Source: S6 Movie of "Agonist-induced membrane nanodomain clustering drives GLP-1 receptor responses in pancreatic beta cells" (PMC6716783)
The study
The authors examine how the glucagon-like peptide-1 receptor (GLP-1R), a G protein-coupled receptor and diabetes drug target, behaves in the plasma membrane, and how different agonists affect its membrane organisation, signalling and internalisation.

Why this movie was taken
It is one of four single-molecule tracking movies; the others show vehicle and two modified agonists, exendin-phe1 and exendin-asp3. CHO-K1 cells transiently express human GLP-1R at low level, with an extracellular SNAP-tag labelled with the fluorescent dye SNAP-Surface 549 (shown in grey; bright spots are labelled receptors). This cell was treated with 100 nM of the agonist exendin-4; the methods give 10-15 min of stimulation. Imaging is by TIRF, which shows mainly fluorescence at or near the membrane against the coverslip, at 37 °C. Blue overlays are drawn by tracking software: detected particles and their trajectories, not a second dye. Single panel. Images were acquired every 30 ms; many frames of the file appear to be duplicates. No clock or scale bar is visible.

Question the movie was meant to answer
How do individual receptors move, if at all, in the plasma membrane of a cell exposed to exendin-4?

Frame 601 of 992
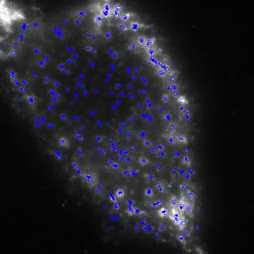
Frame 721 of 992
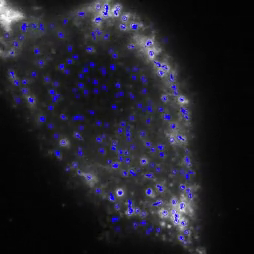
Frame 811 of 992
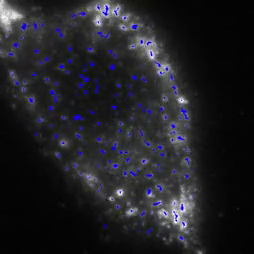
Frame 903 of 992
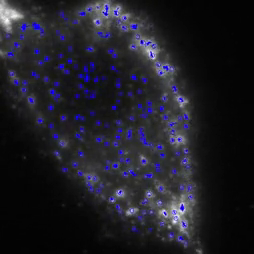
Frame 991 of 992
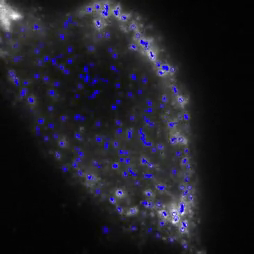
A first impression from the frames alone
A bright receptor-rich body assembles beside a line-shaped track and then stays. Seen: label builds up next to a dim tracked receptor. The track lengthens into a short line, the track ends, and a compact, elongated bright body is left that holds its site to the end. The notes put the gain at about 60% after allowing for overall fading, while most other structures only dim. Inference: receptors may be fed along a linear path into a growing cluster, or a recycling or endocytic tubule or vesicle may be docking at the basal membrane. A gain in TIRF can mean either more receptor or a closer approach to the coverslip. Arrival at the surface during sustained agonist would be unexpected if traffic is mostly inward.

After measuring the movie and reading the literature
Receptor-bright body shifts, brightens and changes shape
In one cell treated with exendin-4, a receptor-labelled patch about 2 micrometres long shifts towards a new spot near the cell base, gets about twice as bright, briefly shows thin arms and then stays, which looks more like an internal sorting compartment than a string of single surface receptors, though no marker proves it.

Limits first: this is 1 event in 1 cell, with no organelle marker and no way to separate depth from amount. The tracker's overlay hides much of the site.

The bright body is real. Early on only three small spots lie there. From about frame 400 a patch above brightens, and its left flank shifts down from y 203 to about 212 by frame 609. The ridge jumps back once at frame 621, so the motion is not perfectly smooth. The lower site roughly doubles between frames 501 and 525, and a less-masked strip below it also rises and stays up. The site has the largest late-to-early ratio in the cell, 2.48 against 1.77 for the next. Drift is at most about 1 px.

Relocation explains part of the change. From the frame-477 peak to 589 the upper box loses about 4.7k and the lower gains about 4.4k. Over the longer baseline, frames 365 to 813, the upper box hardly changes while the lower gains about 10k. So net light also arrived, by approach to the glass, by recruitment, or both.

Two thin arms come and go: one to the right, clearest at frames 641-705, and one to the upper left at frames 713-753, after which a dot remains. The right arm lies where a spot had been tracked and where signal was already moderate. Whether anything pinched off is unknown.

The best reading is an endosome loaded with internalised receptor, moving within the TIRF layer and changing shape (about 0.6). Surface labelling followed by 10-15 min of agonist permits this. A membrane fold nearing the glass is the main rival; a zone to the left also brightens. Feeding of single receptors into a surface cluster is less likely but not excluded by the net gain.

The other movies do not establish an agonist pattern. S8 looks similar by eye. Vehicle and exendin-phe1 cells have even more rising regions by the same count, though noise and overlay make that count weak.

The source passages and Fig 6 use these movies only for diffusion classes. Receptor in tubular/recycling endosomes was already shown by EM, and internal receptor is known to be visible in TIRF. What remains is one probable live example, and a caution, untested in number, that a track may lie over an internal body.

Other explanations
1. Movement of a fold, ruffle or contact of the basal membrane towards the glass (0.2). For: near the margin; net light gain without matching loss; one zone to the left also rises (47 at frame 151 to 71 at 331 and about 70 later). Against: the right zone falls and the upper zone is flat; narrow arms and a leftover dot.
2. First reader's version, receptors fed along a line into a growing surface cluster (0.1). For: net gain of about 10k in the lower box is compatible with recruitment, and neighbours were not summed beyond the two adjoining boxes. Against: the track line lies over a shifting bright lump, and the size is many receptors from the start of the shift.
3. Exocytic fusion (0.03). Against: fusion should spread and dim; the body keeps its shape to frame 991.
4. Artefact (0.07): overlay, codec, focus, drift. For: the core pixels were mostly hidden before frame 511 and box sums use interpolation; the faint arms are most exposed to this. Against: less-masked strip rises and stays; body persists through the sharper frame 811; drift at most about 1 px.

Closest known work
Nearest opened: PMC5913239 (passages). Same: SNAP-GLP-1R, exendin-4, exendin-phe1; EM counts receptor in endosome classes including tubular/recycling endosomes in MIN6B1 cells. Differs: fixed cells, 60 min agonist. Left as new: only a live view, in one CHO-K1 cell, of what is probably such a body changing place and shape in the TIRF layer.
PMC7921015 (passages): live HILO of GLP-1R-GFP uptake about 15 min after agonist and BRET with Rab5/7/11; passages read mention no tubule dynamics.
PMC5589927 (passages): in CHO cells, internalised dopamine D2 receptor-ligand complexes are counted under TIRF, so internal receptor being visible in TIRF is already known.
Abstracts only: PMC5179261 and PMC8353527, tubule formation and scission on endosomes; PMC9307273, TIRF tracking of CCR5.

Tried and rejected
Overlay removal as the sole cause: unlikely, from the less-masked strip, though core pixels were mostly hidden before frame 511. Drift: at most about 1 px. Global focus or lamp change: zones to the right fall and above stay flat, but the zone to the left rises, so local approach to the glass is not excluded. Pure relocation: rejected over the full baseline, because the upper box ends near its starting value while the lower gains about 10k. Agonist-specific rise: not supported; S5 8, S7 16, S8 6, main 1 regions >1.8x; S5 and S7 are noisy and overlay-covered, so the counts do not show organelles either. A steady line in S7 was not counted. Speeds were dropped because the file has no clock.

